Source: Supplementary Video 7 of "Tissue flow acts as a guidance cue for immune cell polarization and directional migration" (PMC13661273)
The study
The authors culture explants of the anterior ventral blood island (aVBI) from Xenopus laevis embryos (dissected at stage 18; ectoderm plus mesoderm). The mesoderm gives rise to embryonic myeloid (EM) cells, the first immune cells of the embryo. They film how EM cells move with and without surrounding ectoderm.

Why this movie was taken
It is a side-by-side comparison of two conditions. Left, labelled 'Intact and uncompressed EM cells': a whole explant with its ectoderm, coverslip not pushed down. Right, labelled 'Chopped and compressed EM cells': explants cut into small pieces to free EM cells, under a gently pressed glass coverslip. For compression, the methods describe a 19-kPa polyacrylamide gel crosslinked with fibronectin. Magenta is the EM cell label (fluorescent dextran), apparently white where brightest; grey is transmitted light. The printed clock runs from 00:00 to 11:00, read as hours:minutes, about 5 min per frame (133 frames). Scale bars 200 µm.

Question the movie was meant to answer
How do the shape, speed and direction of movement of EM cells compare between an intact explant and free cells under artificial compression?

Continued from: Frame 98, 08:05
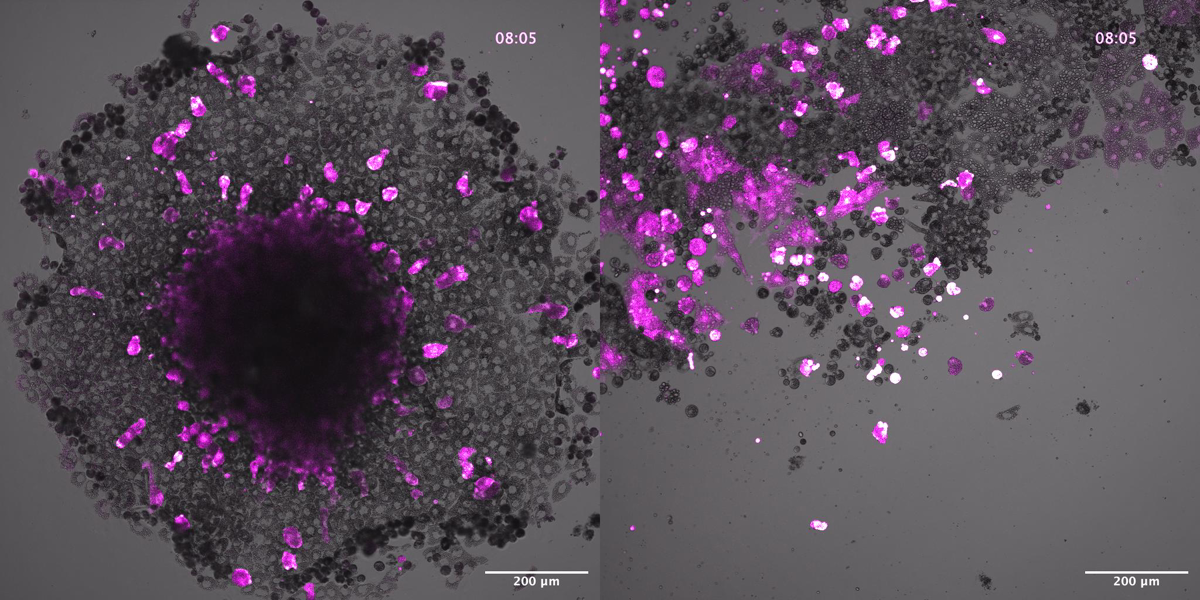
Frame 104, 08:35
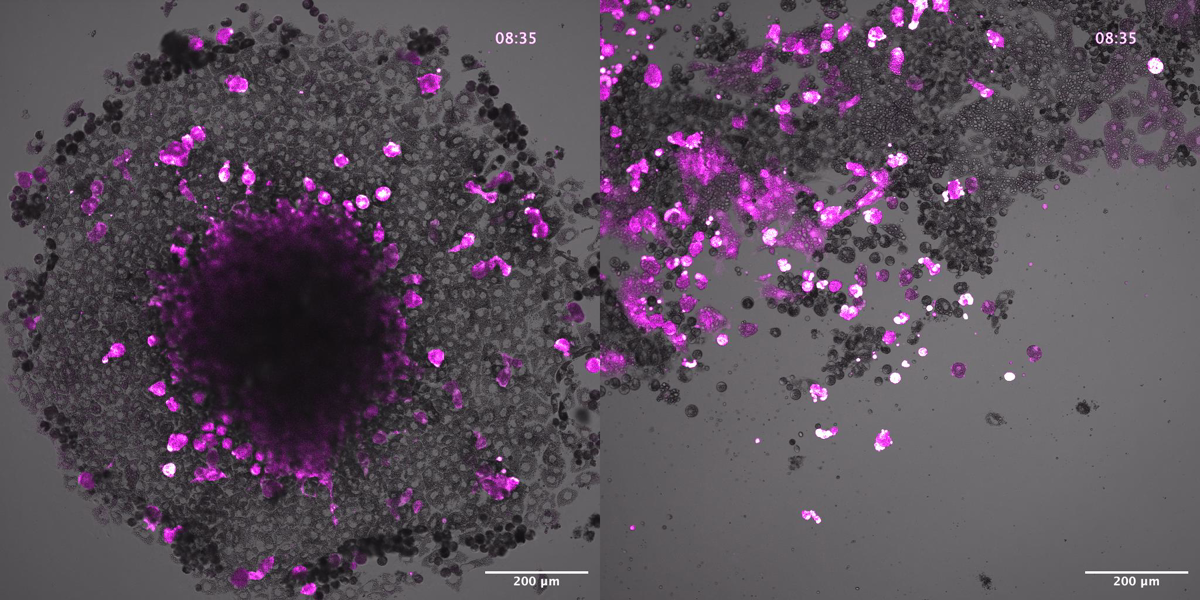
A newly freed EM cell shows that compression still supports crawling 8.5 hours into the movie. It leaves the edge of the small fragment and ends roughly 150 µm away after 30 minutes, moving at 3–10 µm/min as it stretches and compacts. The two isolated cells not far off again reshape almost in place, and a neighbour drifts only about 50 µm. This weakens my suggestion that compression or health had declined across the chamber; arrest more likely reflects each cell's own polarity or local confinement. In the labelled sheet, a tapered strand shortens while another thins and lengthens, consistent with tension redistributing as attachments yield.

In the intact explant, one EM cell with a trailing tail plausibly travels about 130 µm toward the margin (4–5 µm/min). Two others move outward roughly one behind the other, ending about 85–110 µm away. Two cells at the core's flank stretch radially, then compact after little travel. Several near the rim gather and stay in contact, again arguing against prompt mutual repulsion as a rule.

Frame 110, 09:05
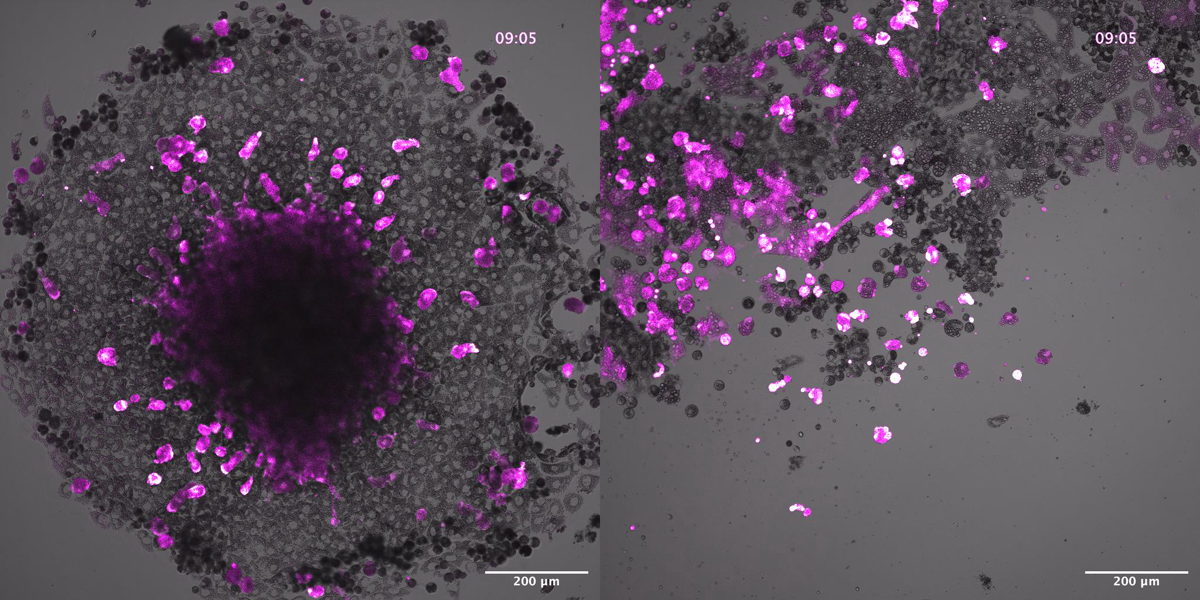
Many EM cells of the intact explant now stretch and edge outward together. From about 08:45, many along the upper and lower-left flanks of the core align with its radius, and by 09:05 they form a loose fringe, with plausible matches having travelled roughly 55–80 µm (2–3 µm/min). The shared heading is only partial: about two thirds of the cells that clearly shift move outward, and the spreading tissue carries some of that. It still contrasts with the freed cells and partly restores my earlier "mainly outward" reading. Crowding at the core, radial tissue gaps or a cue could each cause it. The explant itself is no longer fully intact: a gap opens at one margin from about 08:45 and widens beside folded tissue, probably as tension pulls adhesions apart.

Under compression, one isolated EM cell meets a neighbour by 08:40, at about 9 µm/min. They stay close, then one moves roughly 70 µm away by 09:05, so an arrested cell can repolarise; contact may have helped. The other two mainly reshape. In the fragments, a labelled strand is drawn thin, while a chain of labelled cells extends until about 08:50, then breaks into rounded cells, showing continued loss of cohesion.

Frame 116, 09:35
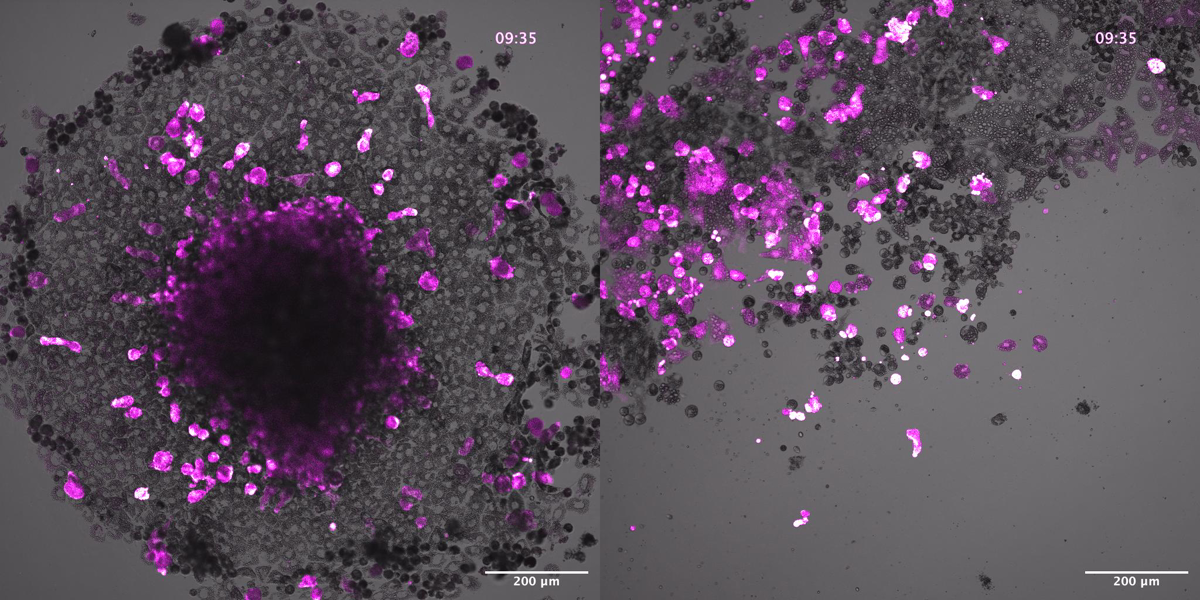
The EM cells of the intact explant lose their shared advance and return to individual bursts, so the earlier radial fringe was transient. Most of its stretched cells below the core round up by about 09:15–09:20 and gain little further ground. Elsewhere, a compact cell stretches, then runs about 80 µm toward the margin after 09:20 (roughly 5 µm/min). Another already elongated cell moves about 90 µm outward over the half hour, and a third about 75 µm. Each probably repolarises on its own as gaps between tissue layers allow.

Under compression, one isolated EM cell advances about 50 µm by 09:15 as it stretches, then slows and reshapes, while another only changes shape in place. Two neighbours draw together into contact, without obvious repulsion so far. The labelled strand joining the sheet to the small fragment thins, separates from the sheet between 09:25 and 09:30, then retracts into rounded cells. Its recoil supports the view that it was under tension, with adhesion finally failing.

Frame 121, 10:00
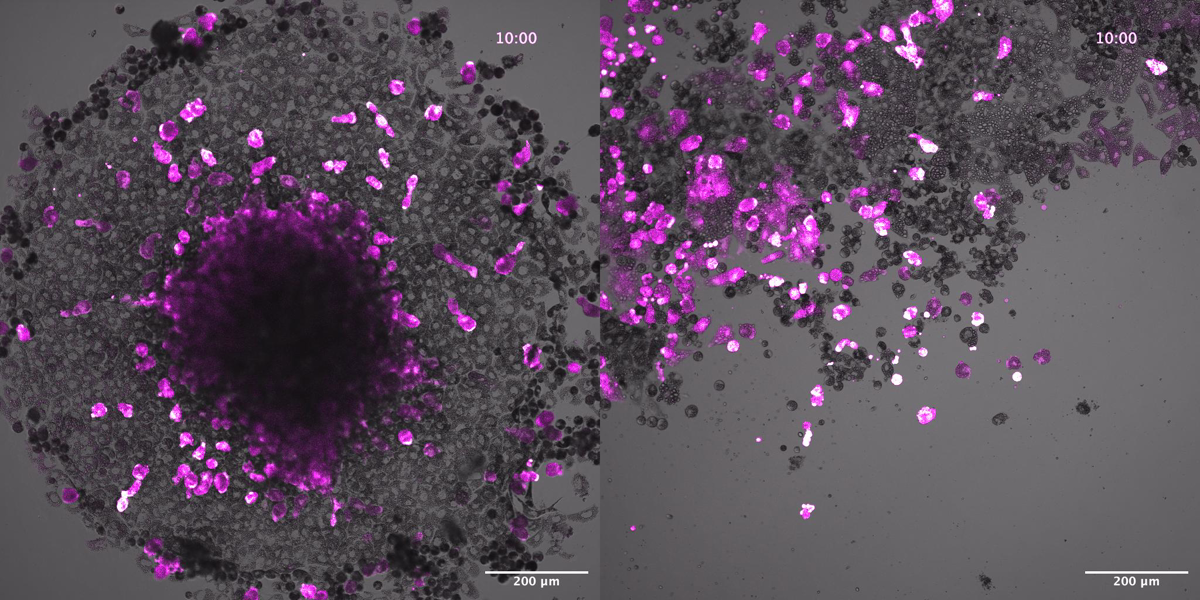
EM cells in the intact explant again move by individual bursts of stretching followed by rounding. An elongated cell advances about 75–80 µm to the rim by 09:55 (roughly 4 µm/min), then compacts. Another, round at first beside the core, lengthens to about 70 µm with a narrow tail and travels about 90 µm obliquely outward over 25 minutes. A dumbbell-shaped cell, or touching pair, gains some 80 µm toward the torn margin by 09:50, then compacts and stops, so the rim may block further advance. Stretching does not guarantee travel: one cell retracts its tail in place, while another extends an arm but shifts little.

Under compression, one isolated EM cell stretches and lurches about 45–55 µm between 09:45 and 09:50 (around 10 µm/min), then rounds up and stalls, probably because its polarity collapses. The touching pair separates to about 80 µm apart, compatible with delayed contact repulsion, though independent repolarisation is possible. The third only reshapes.

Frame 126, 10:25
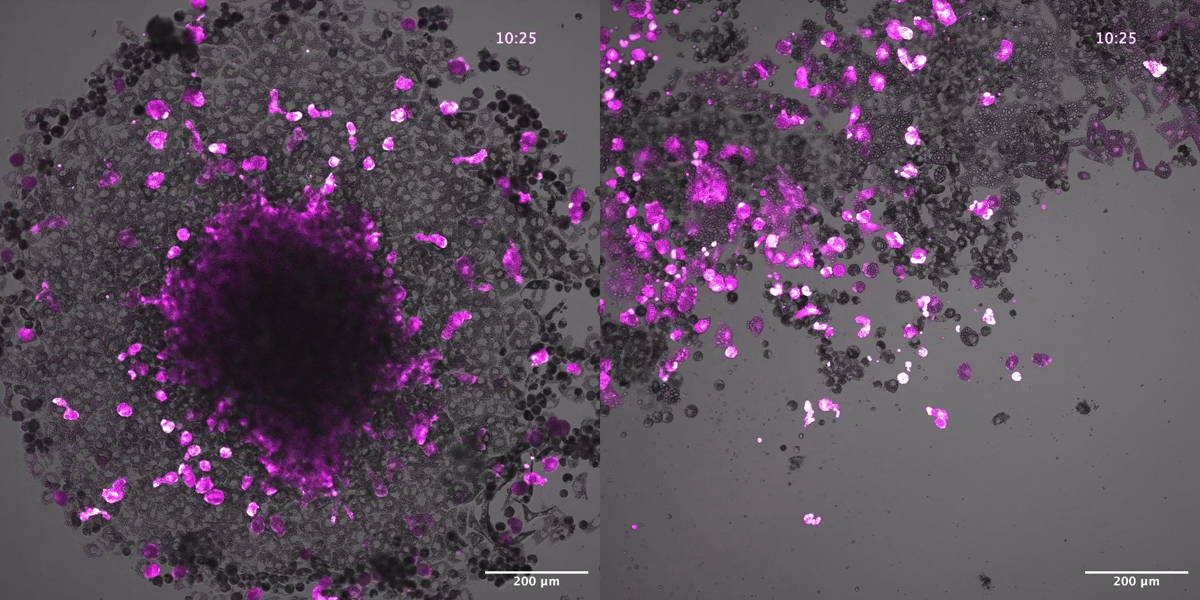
EM cells in the intact explant still cycle between compact and stretched shapes, and the most productive runs go outward. A round cell at the core's flank extends a protrusion at 10:05, elongates along it and travels about 95 µm by 10:25 (roughly 5 µm/min). An already elongated cell plausibly covers about 130 µm obliquely toward the rim, bursting to about 9–11 µm/min between 10:10 and 10:20. Below the core, about three dim cells stretch radially from about 10:10 and have largely rounded by 10:25; around the rest of the core, cells point in many directions, so this is a local pulse and not a shared advance. Two others beside the core round up and re-elongate almost in place, probably because their polarity does not hold or no gap opens.

Under compression, the pair that had separated rejoins by about 10:15 and is still close together at 10:25, which weakens my delayed-repulsion reading and favours independent wandering. The other two isolated cells reshape vigorously but shift only about 15–30 µm, so confinement still deforms them without sustaining a dominant front.

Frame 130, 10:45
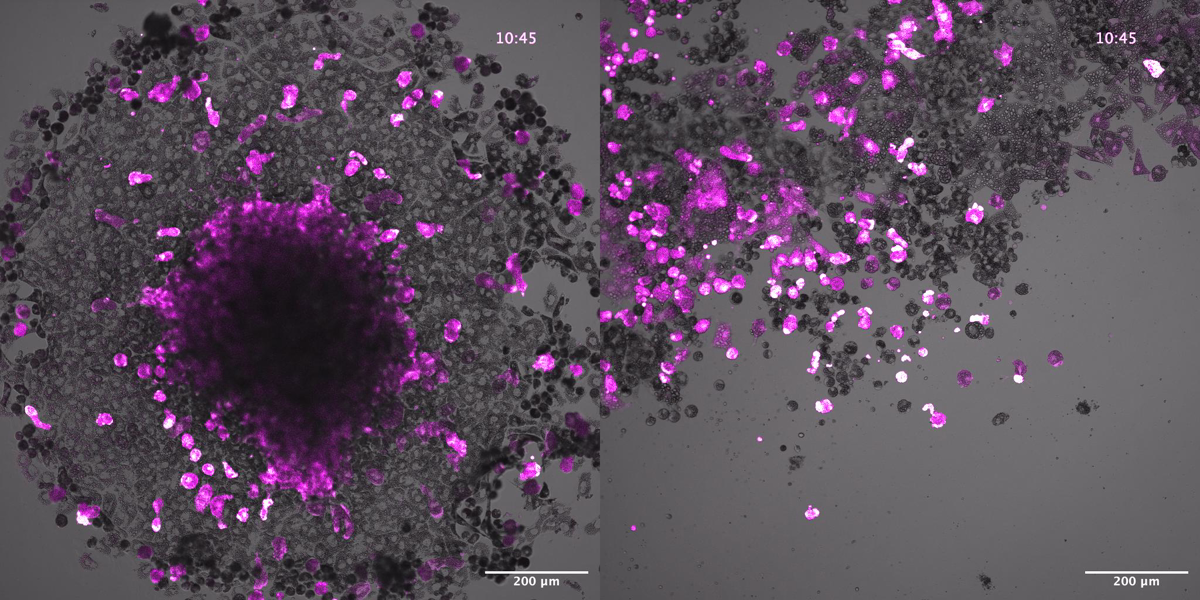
EM cells in the intact explant still travel mainly outward while changing shape. Beyond one pole of the core, a tailed cell advances about 70 µm outward (3–4 µm/min), its body pulling a thin rear behind it. A dimmer cell stretches at 10:35 and plausibly covers about 85 µm (4 µm/min), while a compact one moves about 65 µm, mostly after 10:35. Two others merge outlines from 10:30 to 10:35 and separate by 10:40; one moves off outward at about 5–6 µm/min and the other shortens. Elsewhere, two neighbours shift about 45–50 µm along the core and stay together, so contact has no fixed outcome. The gaps at the margin seem to widen, probably under tissue tension.

Under compression, the isolated pair parts again: one cell heads back toward the small fragment, moving about 90 µm (4–5 µm/min), while its partner compacts nearly in place. This fits independent repolarisation better than a shared cue. The other two isolated cells stretch and retract without travelling, so deformation there still lacks a lasting front.

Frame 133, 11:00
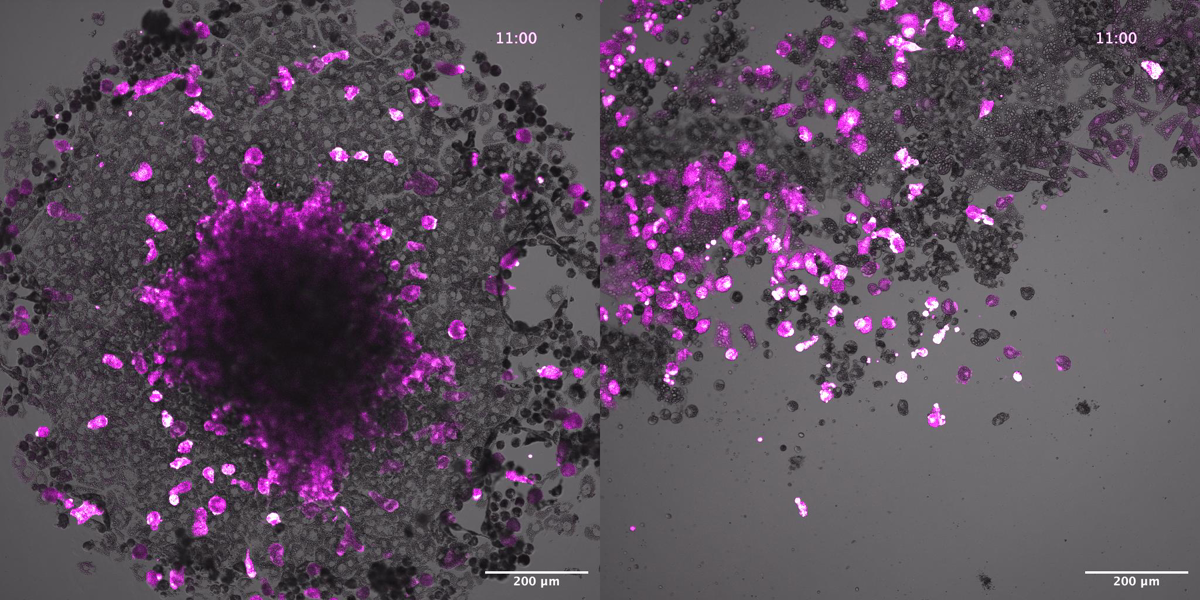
EM cells in the intact explant end the movie still motile. Below the core, one stretches and plausibly runs about 95 µm outward (6–7 µm/min). Another covers a similar distance toward the torn margin as it narrows and lengthens. Between them, a neighbour rounds, stretches across its former axis by 10:55 and rounds again by 11:00 almost in place, so its axis can reset within minutes. Near the rim, labelled cells draw into a strand about 150 µm long, probably guided along the tissue edge. The marginal gaps open further, consistent with continued tissue tension.

Under compression, the lowest isolated cell becomes two-lobed but shifts only about 20 µm; the next reshapes in place. The one heading back to the small fragment slows to about 2 µm/min.

Overall, the movie shows that ectoderm is not required for EM crawling. Free compressed cells made the longest, fastest early runs without a shared heading, but mostly stalled later; intact-explant cells kept moving in shorter bursts, often outward.

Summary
The aVBI mesoderm supplies EM cells that can move either against tissue or, once freed, under a compressed coverslip. The intact explant spread throughout, from about 740 µm wide at 00:00 to 1 mm by 04:20–05:00, and outgrew the field by about 09:00. Labelled EM cells went from a few faint ones at 00:00 to about a hundred by 11:00, through exit, thinning tissue or both. They cycled between round and stretched shapes and moved in bursts, probably as gaps opened and polarity re-formed. Many headed outward, including a radial fringe near 09:05, but others turned back or followed the margin, which opened gaps from about 08:45.

Freed EM cells were already elongated at 00:00. Until about 05:45, the best runners crossed open substrate without ectoderm, bright blunt end first, then paused, reversed or looped. From about 06:25 most isolated cells reshaped nearly in place, though some still made short runs. Meanwhile the labelled sheets in the fragments broke up into many separate, mostly rounded cells. Actomyosin was not visible here; in a companion movie of this study (Video 8), myosin light chain concentrates at the rear of both native and compressed EM cells.

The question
Largely, with limits. Shape: both populations alternated between compact and elongated; intact-explant cells sometimes stretched or branched to 100 µm or more, while isolated freed cells were mostly about 50 µm long and later often two-lobed. Speed: the fastest freed cells held 13–20 µm/min in the first hours (00:00–02:40), against about 1 µm/min for most intact-explant cells, 2–7 in their better runs and bursts near 12 (07:50–08:05); after 06:25 the gap closed or reversed for isolated cells. Direction: freed cells shared no heading. About three quarters of the intact-explant cells that shifted went outward, but about 60–65% once tissue spreading is subtracted, so the intrinsic bias is modest. Ectoderm is therefore dispensable for crawling. This movie alone cannot separate compression from dissociation, but a companion movie (Video 6) shows freed uncompressed cells mostly round and near their clumps, while compressed ones travel hundreds of micrometres. An intact-compressed control is missing, and only a few freed cells could be tracked.

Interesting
First, freed cells kept deforming after travel largely stopped. Confined zebrafish progenitors with a bleb-like front move at about 17 µm/min with a persistence of about 10 minutes (PMC4328143), close to the early runners here, so the later stall may be loss of that stable front or of traction before contractility fails. I am confident of the uncoupling in tracked cells, but not its cause. Tests: image actin and myosin while measuring chamber height, and re-compress stalled cells.

Second, EM cells around the core aligned radially at about 08:45–09:05, well above chance on several flanks, then lost that alignment by about 09:30, although the share of stretched cells hardly changed. Crowding, tissue tension or a core-derived cue could set the axis. I am fairly sure of the alignment and unsure of coordination. Tests: track all cells against a randomised null that includes tissue flow, relax tension by laser cuts, and graft EM cells onto ectoderm lacking a core.

Third, a dimly labelled sheet at the edge of the compressed sample's far fragment separated into flat, spread cells (04:20, 07:35, 11:00). They look epithelial, so dextran may not mark EM cells exclusively, or some labelled cells adopt another state. I am fairly sure of the dispersal, not the identity. Tests: stain for myeloid and epithelial markers, and E-cadherin.

